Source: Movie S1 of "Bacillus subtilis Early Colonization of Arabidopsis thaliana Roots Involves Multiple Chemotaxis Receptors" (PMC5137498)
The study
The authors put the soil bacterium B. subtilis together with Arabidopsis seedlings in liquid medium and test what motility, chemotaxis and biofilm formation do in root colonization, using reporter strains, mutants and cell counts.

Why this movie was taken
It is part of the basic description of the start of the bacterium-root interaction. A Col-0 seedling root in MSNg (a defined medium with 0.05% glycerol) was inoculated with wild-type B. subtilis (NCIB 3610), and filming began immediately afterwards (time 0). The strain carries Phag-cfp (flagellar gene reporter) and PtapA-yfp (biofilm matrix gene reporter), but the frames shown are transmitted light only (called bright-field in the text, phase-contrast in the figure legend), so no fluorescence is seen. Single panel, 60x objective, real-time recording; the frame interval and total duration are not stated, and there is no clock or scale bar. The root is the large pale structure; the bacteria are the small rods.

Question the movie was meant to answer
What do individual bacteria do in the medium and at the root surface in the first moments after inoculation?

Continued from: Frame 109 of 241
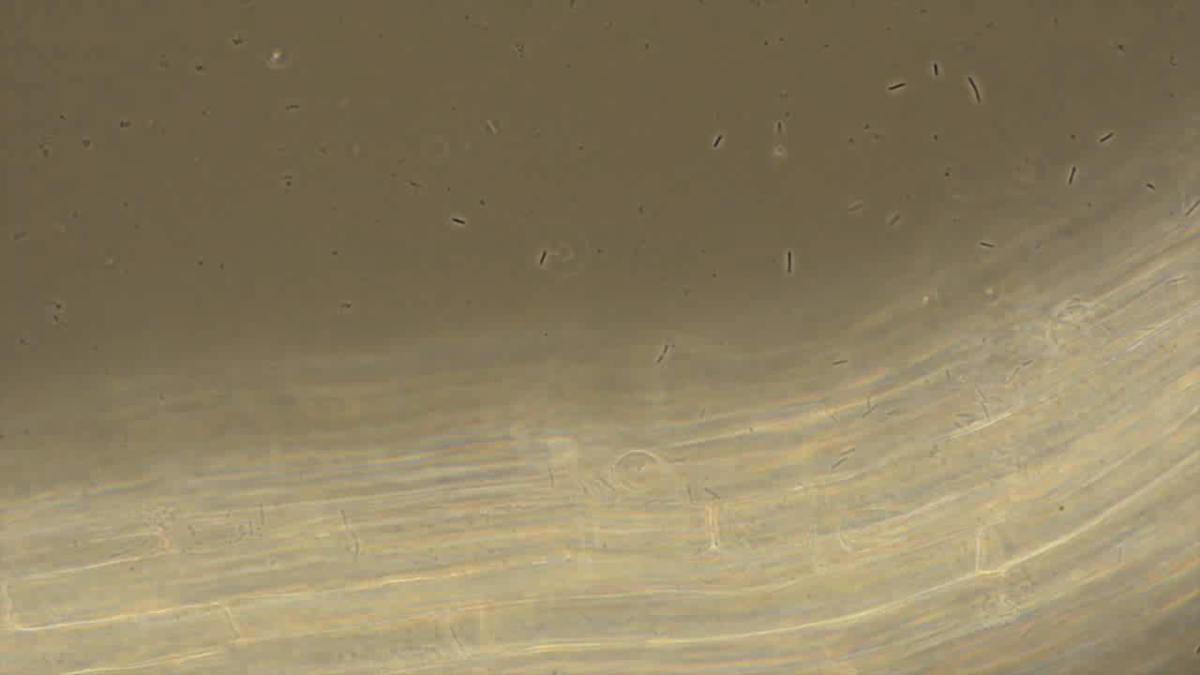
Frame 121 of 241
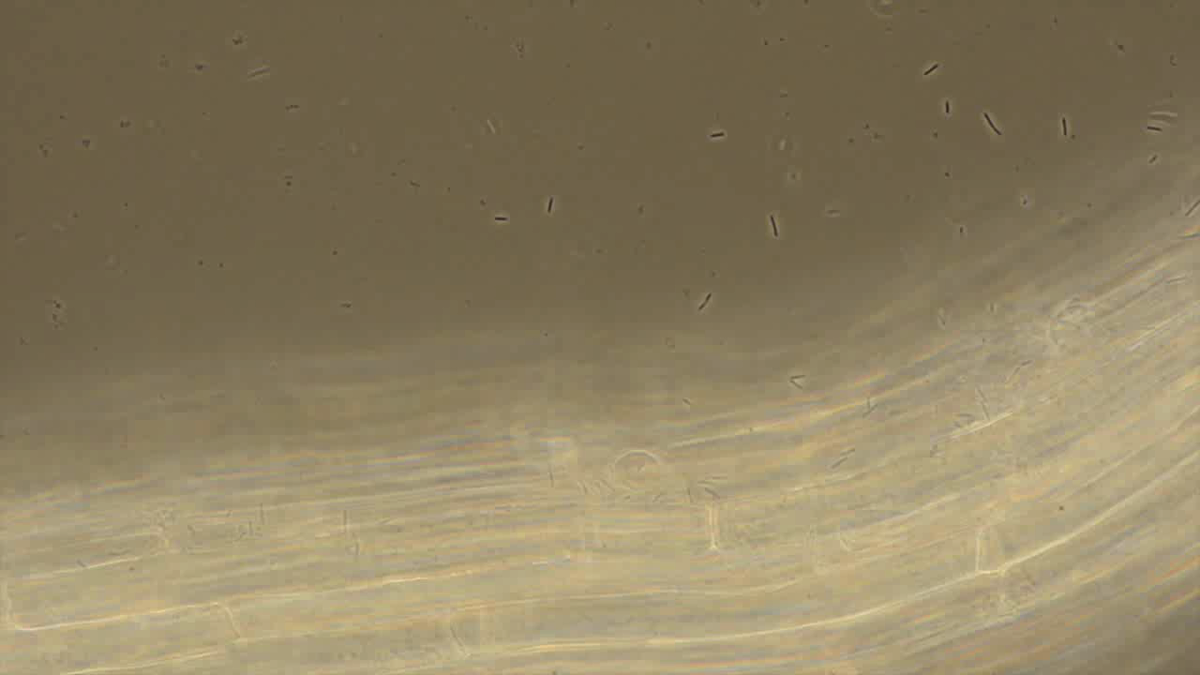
Outward swimming still exceeds rootward swimming: at least six rods head away from the root, one a bent, longer rod leaving the root edge. Against them, two neighbours in the medium, including a flexible long rod, head rootward, and another sharpens, swims rootward and blurs again. Several of the outward swimmers are the same individuals as before, still on their arcs, so this is persistence of a few cells rather than evidence of repulsion.

Reorientation is separable from running here. One rod in the medium swings from steep to nearly parallel with the root early on, then stays put, so turning need not be followed at once by a run. Another near the bend runs, slows, and tips almost end-on, as a tumble or loss of bundled propulsion could produce, though Brownian rotation may add to both.

Over the root edge, a gliding rod meets a second at a sharp angle; earlier meetings were transient, so joining cannot be assumed. On the epidermis, the new arm of the V near the bend and the rods that settled at the end wall and side wall all hold. They now count as confirmed recruits, attached well before biofilm matrix need be involved.

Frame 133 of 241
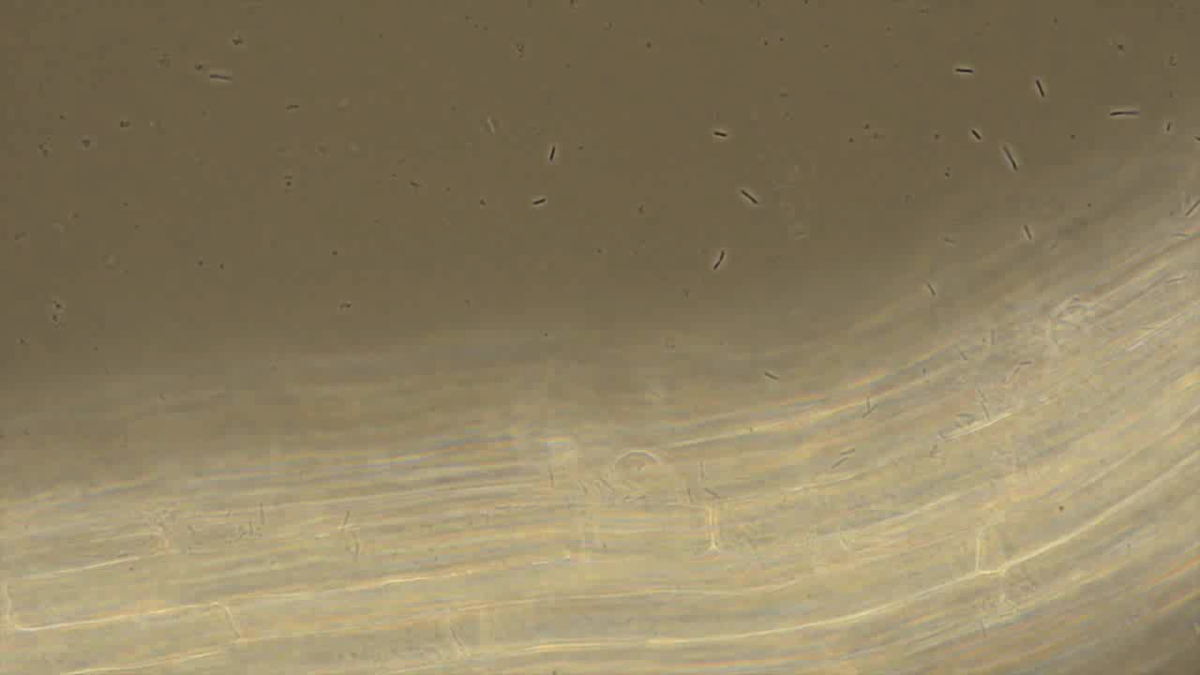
Surface attachment is turning over: one cell settles on the root near the bend while another leaves it. A compact dark oval appears over the epidermis and stays fixed from about frame 128, probably a rod standing almost end-on with one pole on the surface. Meanwhile the early arrival that had lain beside the attached rod near the bend dims and is gone, so its hold was long but reversible, unless it tilted out of focus. The V and the other recruits keep their places.

Two cells that met at the root edge have parted; one fades, and the other slides slowly outward along the margin. Contact there led neither to joining nor to shared attachment.

In the medium, at least four rods swim outward by about two or more body lengths, while about as many head rootward, so the outward excess has gone. One rod that had stopped earlier still only rocks in place. Its stall has outlasted a brief tumble, so weak or absent flagellar drive is more likely, although a tether to the glass is possible.

The long rod leaving the root keeps its path while its bend straightens and then reverses. A curved body rolling against its flagellar bundle would look like this, so flexing at a septum is only one explanation for the earlier bends too.

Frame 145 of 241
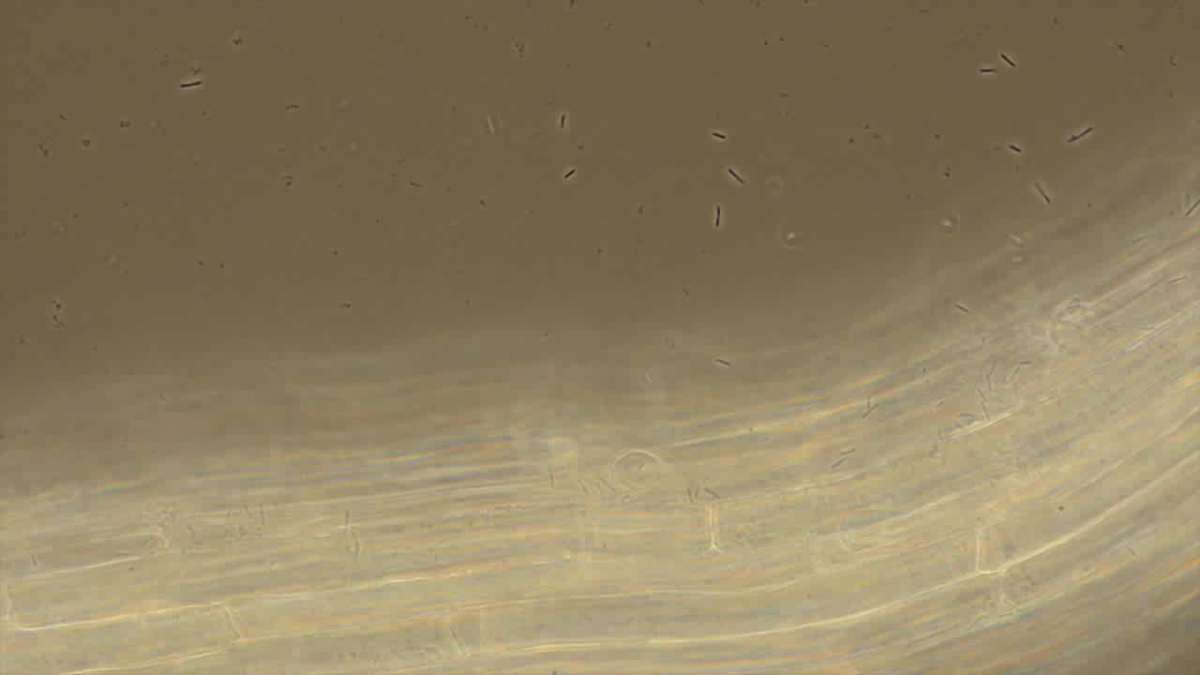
More cells join the rods already on the epidermis. One comes to rest beside the recruit at the end wall, and another stands up beside the group near the bend; both must hold before they count as attached. Elsewhere on the root, an upright rod that had been part of a small group since the start disappears late in the interval, probably by detaching. Arrivals and losses therefore run together, while the V and the other recruits hold.

Among swimmers, some hold one heading across successive intervals while others lose theirs. A short rod and a longer rod already heading rootward each advance about two more body lengths, largely along their axes. Outward runs persist too, including the bent rod, whose curve flattens again, as a rolling curved body would show.

At the root margin, the outward-sliding rod speeds up to nearly three lengths. Another glides toward the bend while its axis swings from steep toward the margin's slope; brief guidance by the surface could do this, but so could its own curved path. Nearby, a third barely advances, tips and blurs, probably changing depth rather than landing. The stalled rod in the medium still only rocks, which keeps weak drive or a glass tether likely.

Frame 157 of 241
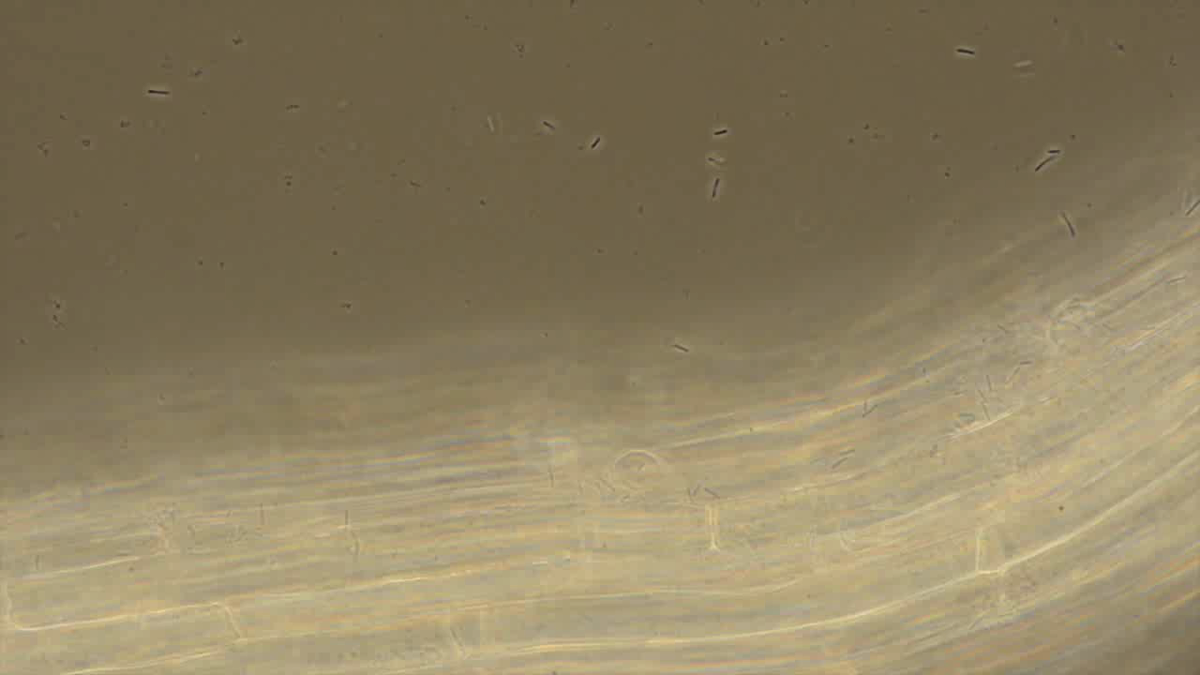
Reorientation and propulsion come apart again. One rod in the medium holds a steep angle for most of the interval, then swings through more than a right angle in about four frames while moving roughly one body length. So sudden a turn after so little change looks more like a tumble than steady rotational drift. The stalled rod near the middle only rocks, while two neighbours swim outward past it and one blurs as it changes depth.

Further along, two rods in the medium pass in opposite directions. Nearer the bend, the short rootward rod meets a long, bent rod travelling the opposite way along the root. They end nearly touching, but earlier meetings were transient. Another long rod keeps heading rootward, steepening as it goes.

On the epidermis, the two possible joiners stay for the whole interval. The one at the end wall leans away from its neighbour into a V with its lower end almost fixed, as a cell held by one pole would; the upright one by the bend keeps its place. Beside that bend group, a further rod glides over the surface and stops. Landing is therefore continuing, one cell at a time and close to cells already there. The margin glider runs on about two lengths.

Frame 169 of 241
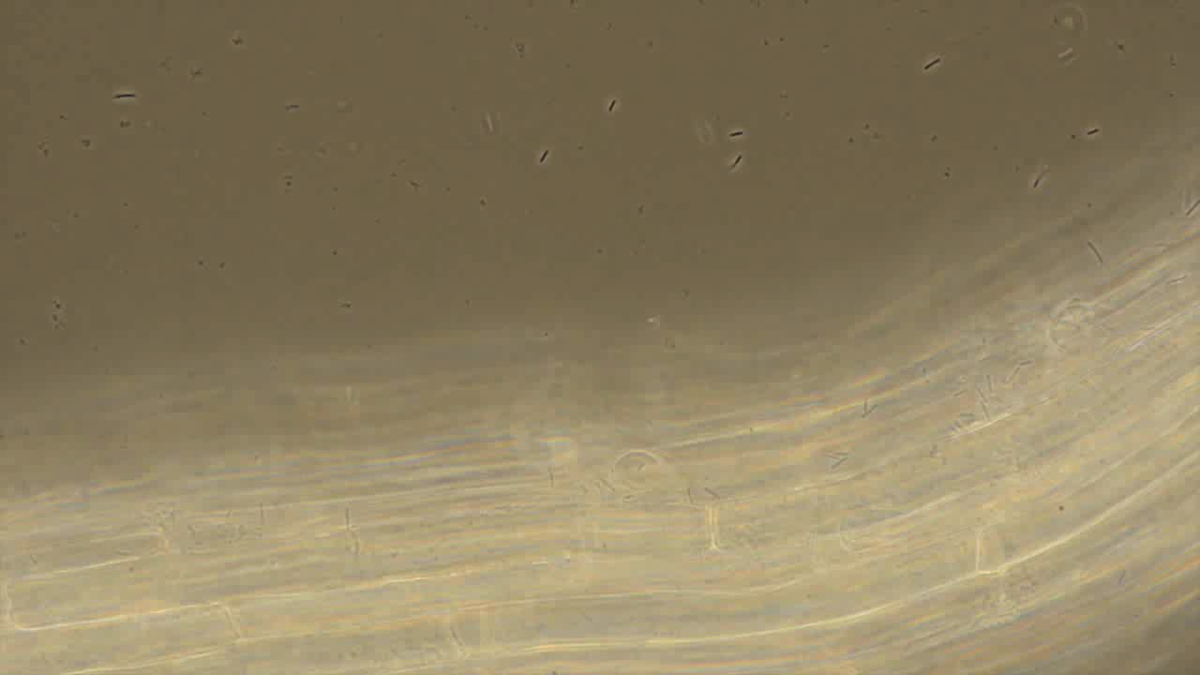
The bacteria show the tumble-then-run order more clearly here. In the medium, one rod swings from shallow to steep almost in place, then runs rootward, while its neighbour swims about two body lengths outward. Turning while slow and then moving off fits flagella re-bundling on a new heading; these opposite choices give no sign of net attraction.

The nearly touching pair near the bend has parted, another transient meeting. The short rod runs on along the margin; the long, bent one barely advances, pivots steeply and tips. A different long rod continues to the root edge and dims, without a confirmed landing. The margin glider turns outward, leaves the edge, then tips nearly end-on. A nearly stationary rod near the middle shifts about one length late on; if this is the stalled cell, a fixed glass tether becomes less likely.

On the epidermis, attachment proves loose in some cells. A close pair that had lain side by side since the start opens into a V, possibly a cell pivoting about an attached pole. The second rod at the end wall blurs and is lost early on, so its stay was brief. The first recruit there, the V near the bend, the end-on cell and the rod that had just stopped beside the bend group all hold.

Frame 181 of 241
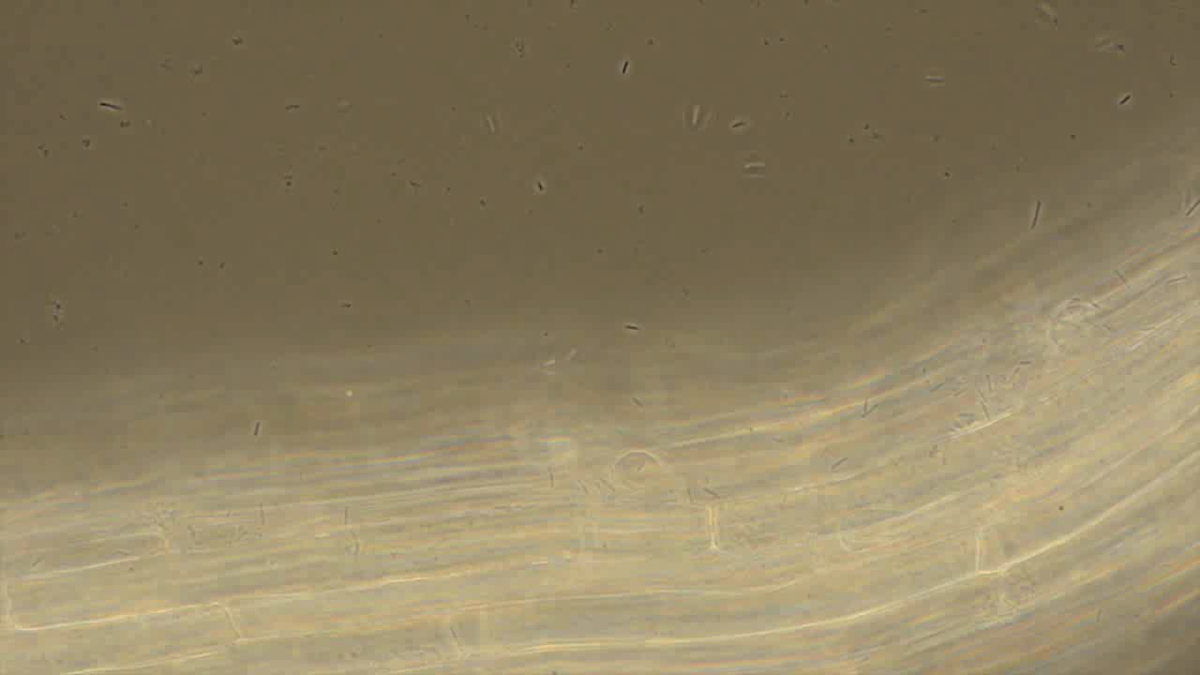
Neighbouring bacteria keep opposite headings, so the recent reorientations have become sustained runs. The rod that turned and set off rootward advances about two more body lengths, then foreshortens as it tips. Its neighbour continues outward just as far, so this pair still gives no sign of a shared attractant response.

Nearer the root, a blurred cell comes into focus steeply angled, then swings about a quarter turn with little travel, more like a tumble than slow drift. By the bend, the long rod that had pivoted and tipped lies flat again and heads rootward, so its pause did not mean lasting loss of propulsion. Another rod moves inward over the epidermis without stopping, while one farther along swims outward and sharpens.

On the epidermis, the pair that had opened into a V is reduced to one rod. The cell that pivoted is the one missing, so loosening at one pole probably came before release, although a tilt out of focus would look similar. Most other cells hold, including the recruits at the end wall, along the side wall, in the V near the bend and the one that stands end-on, so losses do not cancel the new attachments.

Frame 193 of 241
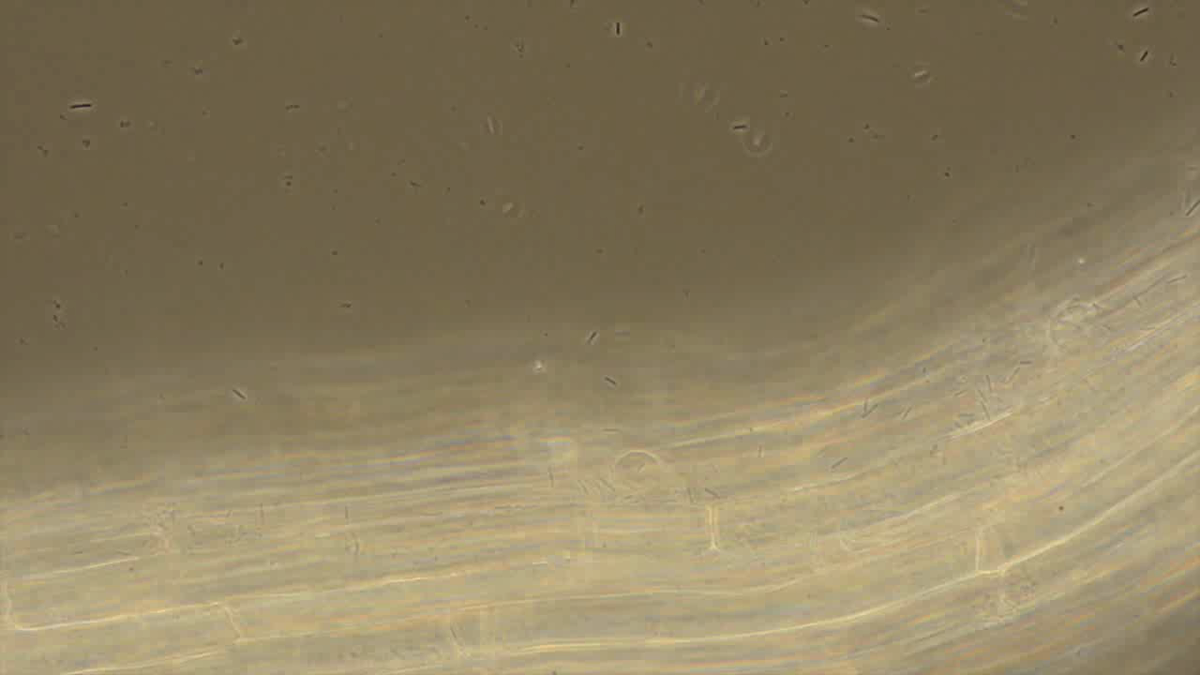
Bacteria near the root can turn while still running, so changes of heading here need not begin with a stop. The outward swimmer farther along the root covers about two body lengths while its axis swings through perpendicular to the margin, a gradual curve to the same side as most other long paths, which fits circling near a chamber surface. By contrast, a rod at the middle of the margin slows, swings and fades almost in place, closer to a tumble or loss of drive, while another sharpens as it approaches.

The long rod by the bend continues rootward, then dims over the epidermis, so landing remains unproven for it. A rod does stop on the epidermis near the V, however: it glides in obliquely, shortens as it tilts, and is stationary by the end, a possible new attachment. The earlier recruits and most groups hold.

At least three rods in the medium keep swimming outward. The earlier rootward swimmer blurs as its path turns more along the root, so visible traffic still gives no sign of net attraction. The stalled rod rocks without travelling even as another passes close.

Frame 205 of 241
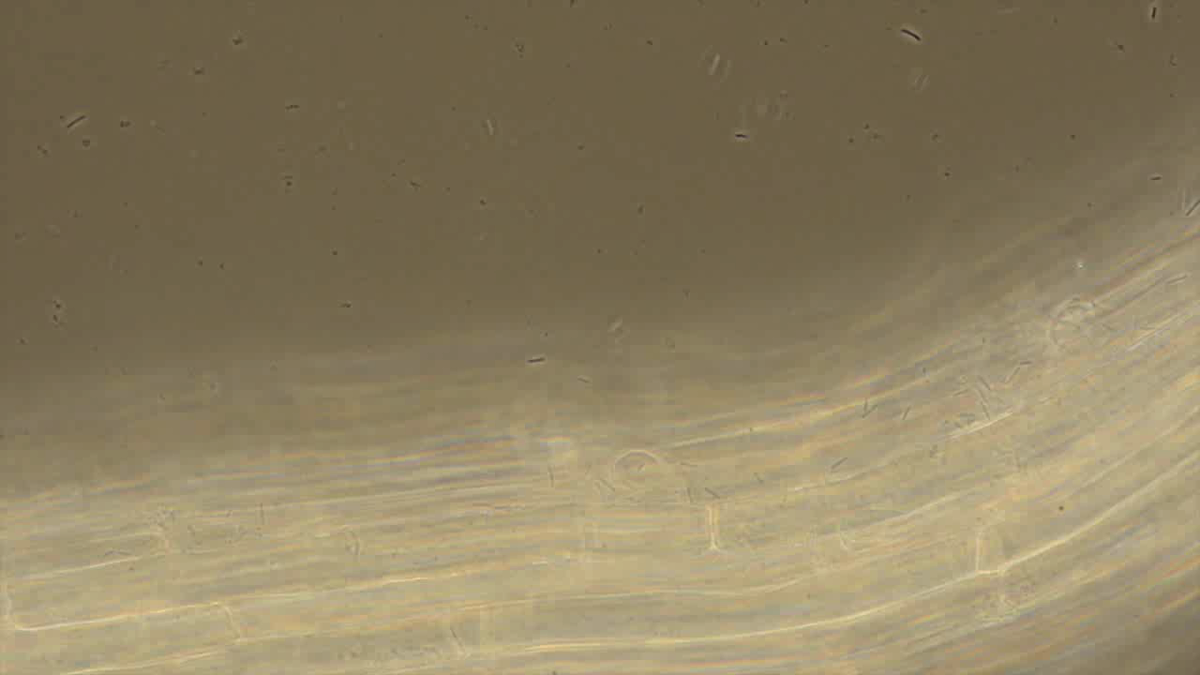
Near the middle of the root margin, a bacterium changes both tilt and heading with little travel. It begins nearly end-on, lies down at a steep angle, then swings until almost parallel with the root. The swing is smooth, roughly 10 degrees per frame in one sense, so steady rotation, as by a cell whose flagella turn it without driving it forward, fits better than a single abrupt tumble. It has not yet swum off or landed.

Beside it, one neighbour fades with little net movement, and another creeps along the margin while dimming. These are probably depth changes, showing that cells can linger near the root without attaching.

In the medium, two rods swim outward, one leaving view, while a third runs obliquely rootward for about two lengths, so no net attraction shows. The stalled rod blurs and sharpens again at the same spot, which keeps weak drive or a tether plausible.

On the epidermis, two cells are lost: the early arrival that had stood upright on one end, and one of the parallel rods beside the rounded outline that was there from the start. Both probably detached, although the upright rod could have tilted out of focus. The rod that recently stopped near the V stays, and one in the bend group changes angle in place.

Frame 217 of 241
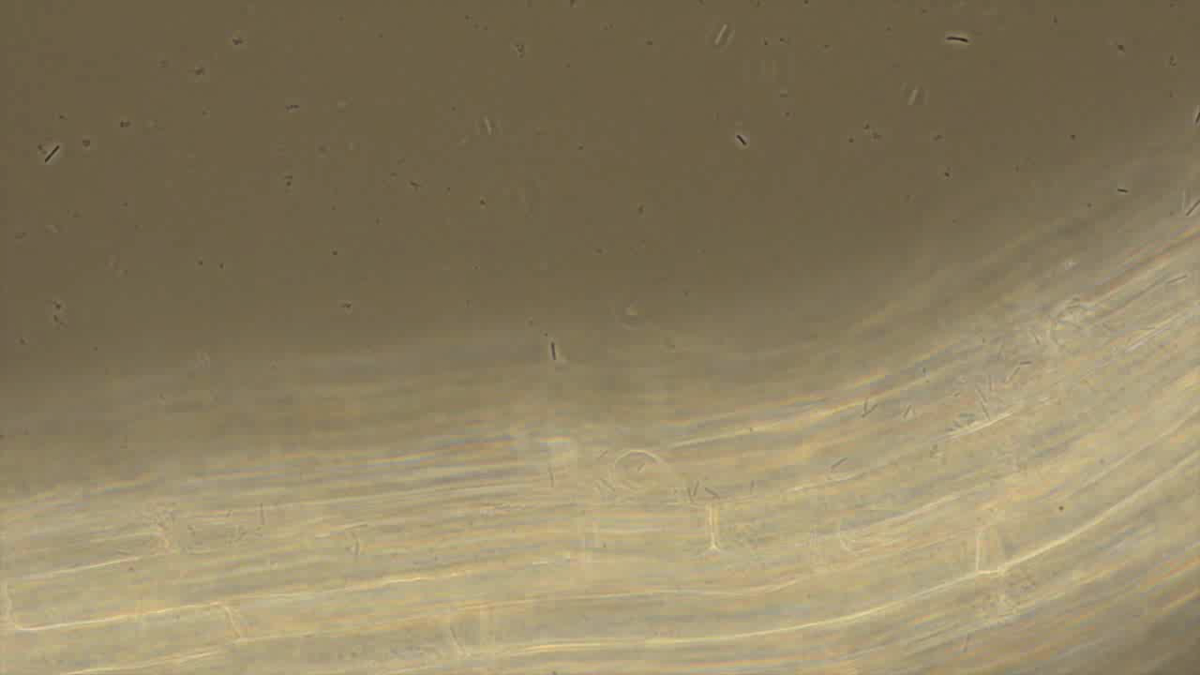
The bacterium near the middle of the root margin keeps turning without swimming off. It sweeps another quarter turn in the same sense as before, quickly at first and then more slowly, until it stands almost perpendicular to the root, while its centre moves about one body length. Nearly half a turn in one sense is unlikely from Brownian rotation and too long for one tumble. Weak or poorly bundled flagellar drive that rotates the body is more likely, although pivoting about a pole touching the glass is possible. The dim cell beside it fades in place, probably by leaving focus.

In the medium, one rod runs about two lengths along the root, rocking in tilt as a body counter-rotating against its bundle would; another swims rootward, while a blurred one moves outward, so no net attraction shows. The stalled rod rocks again at the same spot.

On the epidermis, a second rod comes into focus beside the recruit at the end wall near the rounded outline, and the two make a clear V. Another cell had stood in this place earlier and been lost, so it is either a new arrival or the same cell tilting back. A faint rod also appears beside the outline, but it must persist to count as a recruit.

